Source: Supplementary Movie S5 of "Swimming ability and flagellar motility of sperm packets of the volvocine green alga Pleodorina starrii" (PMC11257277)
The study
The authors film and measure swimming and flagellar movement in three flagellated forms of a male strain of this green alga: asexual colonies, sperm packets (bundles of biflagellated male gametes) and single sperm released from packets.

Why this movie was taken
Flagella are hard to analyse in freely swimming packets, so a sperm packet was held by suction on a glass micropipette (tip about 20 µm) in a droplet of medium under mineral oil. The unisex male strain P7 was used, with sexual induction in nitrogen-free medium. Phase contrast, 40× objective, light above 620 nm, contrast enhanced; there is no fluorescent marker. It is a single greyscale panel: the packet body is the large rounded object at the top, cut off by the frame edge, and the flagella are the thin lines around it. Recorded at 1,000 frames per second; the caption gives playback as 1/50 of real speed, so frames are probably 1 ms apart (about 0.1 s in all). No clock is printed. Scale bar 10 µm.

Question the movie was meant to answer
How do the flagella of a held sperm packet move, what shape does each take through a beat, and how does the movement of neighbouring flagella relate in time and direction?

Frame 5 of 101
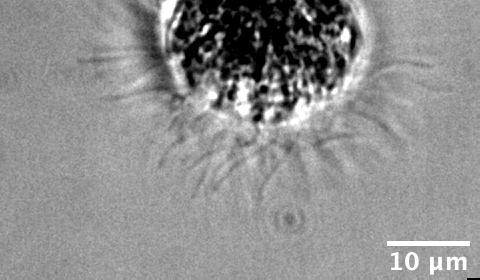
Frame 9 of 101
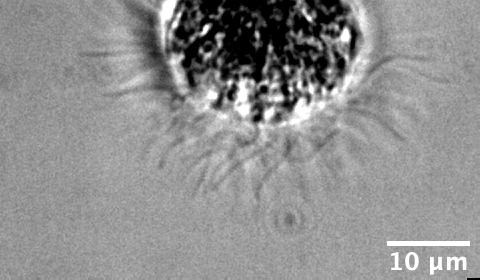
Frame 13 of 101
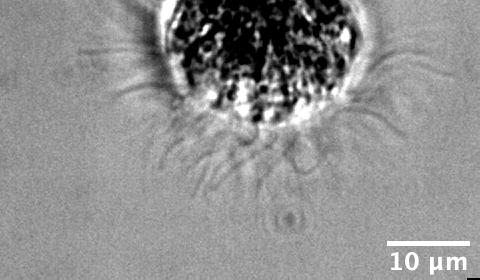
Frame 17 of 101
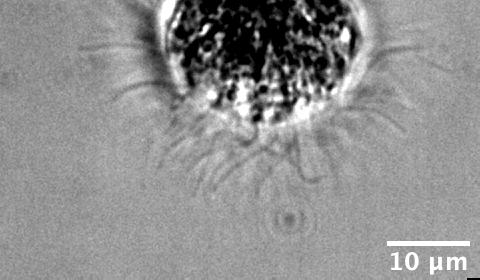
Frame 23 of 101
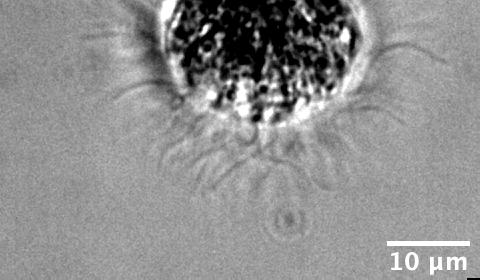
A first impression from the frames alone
Stroke events on the nearer flank run in order from the pole toward the held side, a possible local metachronal wave. Seen: the polar flagellum folds at about frames 9-13, while the flank flagellum, roughly 8 µm along the margin, folds at about frames 29-35. The arch closer still to the held side is creeping in its effective stroke past frame 42. The order repeats. The polar flagellum turns back toward this flank at about frames 45-53, while the flank flagellum is still unrolling. It refolds at about frames 87-91, while the flank flagellum has not folded by frame 101. Inference: the phase travels in the direction of the effective stroke (symplectic), as reported for held Volvox. The lag is not constant: about 20-24 ms for the first fold, about 5-10 ms for stroke onset, and more than 10 ms for the second fold. Coupling would therefore be loose. The notes compared pairs and found no packet-wide wave, but did not test this ordered series on one flank.

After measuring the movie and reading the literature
Sperm-packet flagella beat in a pole-to-side wave
On one side of one held packet of algal sperm, a flagellum nearer the front tip folded before one farther down the side in all seven beats that could be read, which is the travelling wave the authors already described and plotted for this same movie.

A sperm packet of Pleodorina carries tens of flagella on its front. One packet is held by suction here, with its right flank in view. Do flagella on that flank fold in order from the pole toward the held side?

For the two positions that could be read, yes. A kymograph about 4 µm outside the margin shows the near-pole flagellum folding at about frames 9-13 and again at 88-93. The flagellum 6-8 µm farther along folds once, at about 29-38, and not again by frame 101 (images). Drift and repeated frames are excluded. One claimed number failed: the second effective stroke starts at nearly the same time at both positions, about frames 44-49.

The file holds only one complete lag, so the test needs more beats. The paper's kymograph covers 500 ms of the same packet. Read by eye, the flank position follows the near-pole one in 7 of 7 beats, by 7-26 ms, mean 19 ms in a cycle of 64-83 ms. A track still nearer the pole leads in only 4 of 5 matched beats and misses another, so order weakens toward the pole. This is one flank of one packet. On the left flank the strokes run away from the pole, but I did not measure fold order.

In S1, two of two free packets show the same outward pattern: 26 of 38 neighbouring angle pairs lag outward, 9 show no lag and none on the flanks lags inward; three were weak or on the axis. In S2 an asexual colony shows strokes and waves in one direction, though two other contours failed to show it.

The source paper already says this. It calls the wave in this movie symplectic, top to periphery, and plots it with arrows and traces. Held Volvox shows the same kind of wave with phase defects (PMC4528573). What remains is only the lag per beat. That coupling through the fluid sets the order is untested here.

One side lead: in the two free packets the wave recurs about every 36-41 ms, half the interval in the held packet (57 of 66 bins). The synthetic control shows that the measure can halve a true 72 ms beat in 18-31% of cases, which is less than seen but not negligible, and ordered rows at different depths could add stripes. Filming one packet before and after suction, or following single flagella in free packets, would decide it.

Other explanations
1. Chance phase relation of independent beaters, about 0.05. For: one complete lag in the file, lags spread from 7 to 26 ms, slips in the innermost track. Against: same sign in 7 of 7 beats with bounded lags, and outward lags in two of two free packets. Seven beats of one pair are not independent trials.
2. The wave really runs side to pole and the order is aliased, about 0.01. For: +19 ms could be read as about -53 ms. Against: the gradient is continuous between positions.
3. Optical or holding artefact in the order, about 0.01. Against: drift no more than 0.2 px, and free packets show it.
4. Strict phase locking with constant lag: came out against (lags 7-26 ms, slips).

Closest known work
PMC11257277 (opened): the source paper; same packet, flank, wave and direction, with a longer kymograph. Left over as new: only the lag per beat and its spread, read from their own figure.
PMC4528573 (opened): Volvox carteri held on a pipette; symplectic wave from anterior to posterior in all 60 colonies, with phase defects and a hydrodynamic model. Same kind of wave and imperfect locking; differs in organism, form (large asexual colony), rate (32 Hz) and method (flow).
PMC5070036 (abstract only): restates the symplectic wave of held Volvox.
PMC4113993 (abstract only): two held Volvox cells coupled through the fluid; no packet.

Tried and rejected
Structure-tensor velocity in 20 px bins: effective strokes show, but folds are too fast and faint (only 3 of 12 bins passed the negative threshold, two of them near the pole), so it was not used for fold times. Automatic ridge of the near-pole flagellum jumped at frames 25-31. First S2 contour, from a thresholded circle, gave mixed signs, and a contour at 68 px gave no net direction; only the 78 px contour, clear of the glare, showed the wave. Period measure on the held packet was not possible because the file spans little more than one beat; a synthetic control was run instead and shows a real bias.

